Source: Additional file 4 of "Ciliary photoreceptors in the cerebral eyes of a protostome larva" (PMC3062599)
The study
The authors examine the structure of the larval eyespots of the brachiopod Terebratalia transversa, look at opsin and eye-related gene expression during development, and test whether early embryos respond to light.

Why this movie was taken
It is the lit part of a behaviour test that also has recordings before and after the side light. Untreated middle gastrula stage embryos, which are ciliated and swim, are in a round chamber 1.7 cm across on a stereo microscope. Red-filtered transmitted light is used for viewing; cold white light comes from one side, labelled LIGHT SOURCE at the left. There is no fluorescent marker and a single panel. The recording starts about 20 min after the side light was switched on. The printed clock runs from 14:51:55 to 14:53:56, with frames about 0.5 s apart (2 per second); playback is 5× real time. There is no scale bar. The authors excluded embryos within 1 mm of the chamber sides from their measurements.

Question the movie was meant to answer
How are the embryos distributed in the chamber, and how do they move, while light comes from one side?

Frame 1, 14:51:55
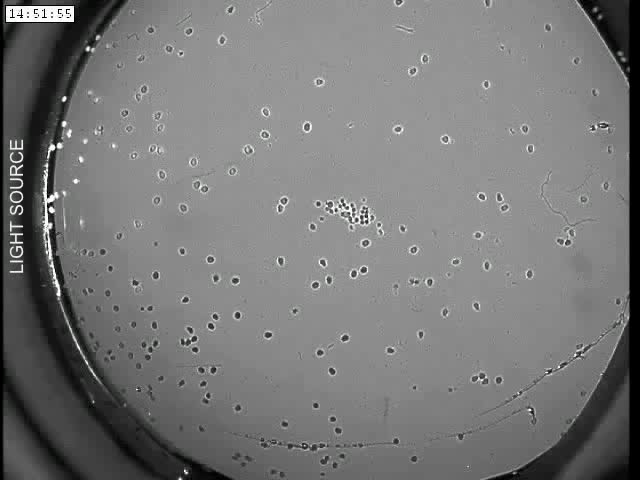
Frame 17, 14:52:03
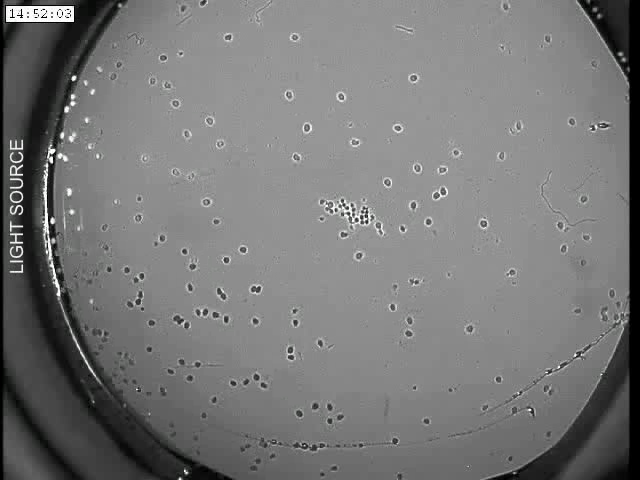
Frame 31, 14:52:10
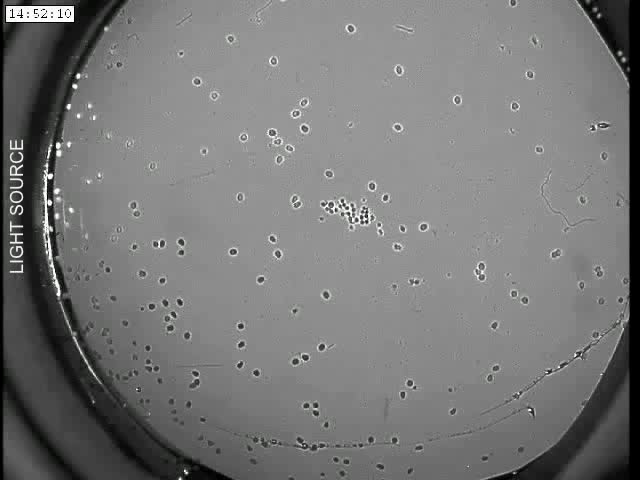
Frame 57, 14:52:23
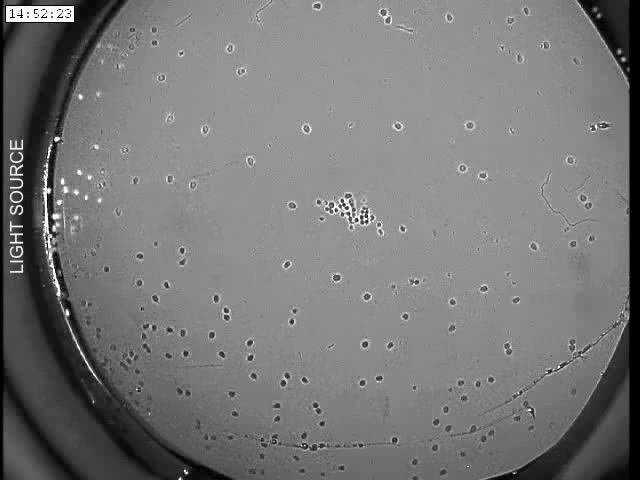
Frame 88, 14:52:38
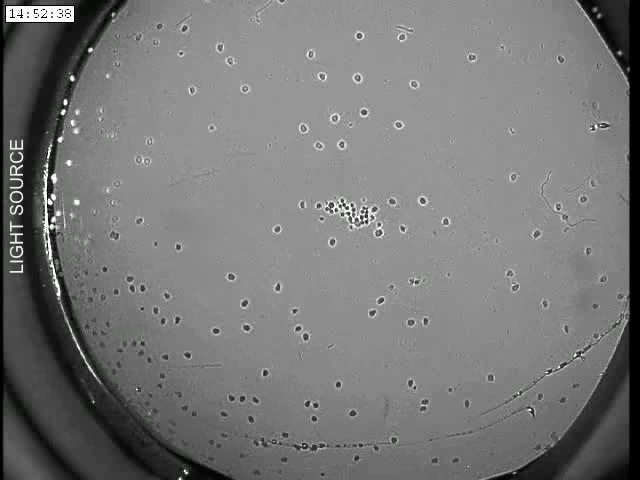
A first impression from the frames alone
The densest crowd lies below the zone where embryos visibly scatter the side light. Seen: bright scattering embryos are confined mainly to a strip along the middle and upper lit wall. The persistent crowd sits lower, and its members look dark even near the wall. Inference: the embryos may settle where light is intermediate, or at the edge of the beam, rather than at its brightest part. Alternatively the slow circuit carries arrivals downward, or scattered light from the lower crowd simply does not reach the camera. This matters because simple positive phototaxis would centre the crowd on the lamp axis.

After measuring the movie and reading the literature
Light-drawn brachiopod embryos crowd beside the beam
In one lit recording, eyeless brachiopod embryos away from the wall were thickest in a dark patch below the lamp's beam, possibly because a circulation also seen without the lamp carries them past it.

Only one lit movie and one distinct unlit movie are available, so nothing here is replicated, and the tests that would settle the cause (moving the lamp, stopping the circulation, measuring the light) cannot be run.

Middle gastrula embryos of Terebratalia have no eyes, yet gather towards a side lamp. The first reader noticed that the crowd lies lower than the strip where embryos shine, and suggested they may settle at intermediate light or the beam edge.

The embryos give a rough light map. With the lamp on, bodies in the upper left are brighter than in the unlit movie; in the lower left they are at unlit level, darker than on the far side. Outside the 1 mm margin, lower-left density is 0.88 per mm2 lit against 0.61 unlit, while upper left is 0.51 in both. The lower-to-upper ratio exceeds 1 in three of three lit time blocks and one of three unlit blocks. So the offset is real in this movie. It is not the whole picture: the rim holds about four times the unlit density on both sides of the beam edge, though reflections may inflate the lit part.

A preference for dim or edge light is not supported. In a symmetric test at the edge, 84 of 88 lit crossings went through, against 72 of 73 unlit, with more tracks lost in light. The light-induced drift points left and up, away from the crowd. In-plane speed in the lower left equals the unlit value among moving tracks.

A circulation runs down the left side in both movies. Swimmers moving with it are about 2 px/s faster than those against it, so part of it is moving water, probably about a third; the rest looks like a heading bias. In simulations, light and circulation together skew the crowd downward and neither does alone, but flow at the measured strength gives only about 1.1, the full circulation 1.1 to 2 depending mainly on the assumed light field, and the simulated peak lies higher than the real one. Net downward crossing is also weaker lit than unlit. This remains the best account, at about 45%; lamp geometry, tilt and chance stay open.

The paper reports left against right only. In this movie the surplus outside the margin lies mostly where little lamp light reaches, which a simple slowing in bright light would not predict there. Additional files 3 and 5 are pixel-identical and later than the lit movie, so no pre-light recording is supplied. The nearest opened case is Chlamydomonas placed jointly by light and a plume. With the lamp on the opposite side and the circulation unchanged, the crowd should move to the upper right.

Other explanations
1. Lamp or chamber geometry, source effectively lower left (about 20%). For: wall glare reaches y~300 while bright embryos stop near y~240. Against: the light-induced drift is left and up. Needs a moved lamp.

2. Chance, tilt or uneven depth (about 15%). For: the unlit movie is denser low in the field and its ratio varies 0.76-1.53; one lit chamber only. Against: lit ratio steady at 1.8-2.2.

3. Intermediate-light preference or avoidance of bright light (about 10%). For: interior crowd outside the beam; a few turn-backs at the edge in light (8 of 200 across both directions and three edge positions at 20 px tolerance after removing lost tracks would be overlapping counts, so take one edge: y=255, 12 px, 4 of 88 lit vs 1 of 73 unlit). At y=275, 5 of 63 downward crossers turned back into the brighter side lit vs 0 of 57 unlit, which is opposite to holding beside the beam. Against: most cross freely; lit rim about 4x unlit; crowd bodies are at unlit brightness, not intermediate.

4. Slowing in the crowd: median 11.1 lit vs 11.2 px/s unlit in the lower left, so slowing caused by light is not seen (about 5%). Near-wall cells in a check look slower in light (4.5 vs 11.4 px/s at y 240-300) but include static debris and swaps between crowded neighbours, so this is unresolved.

5. Counting bias (about 5%): see threshold and gap tests.

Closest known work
PMC4823988 (opened, passages), nearest: motile Chlamydomonas in a cylinder with blue light and a bubble plume form a ring only when motile and phototactic; light response and flow jointly place the crowd, as proposed here. Differs: alga, light from the top, imposed plume, with non-motile and no-light controls that this movie lacks.
PMC5471259 (opened, passages): Chlamydomonas circle around a local light maximum; crowd stays centred on the light.
PMC9986316 (opened, passages): Euglena gather in a darker circle with no distinct path change at its border; attributed to negative phototaxis.
PMC3062599 (source, opened): left-side accumulation only.
PMC10332607 and PMC11588070: listing only.
Left as new: the offset from the beam in this one brachiopod recording; no such report in searches 22-25 and 27-29.

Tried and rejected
My first edge test (28 of 30 and 42 of 43 crossing) counted turning back at a larger distance than crossing and ignored lost tracks, so it was biased; replaced by a symmetric test: y=255, 12 px, lit 84 through, 4 back, 15 lost; unlit 72 through, 1 back, 6 lost. More tracks are lost in light. Treating the whole circulation as water flow: rejected by the speed test. Counting bias. Background difference as a light map: only glare and exposure change. Light alone or circulation alone in simulation: no lower skew.

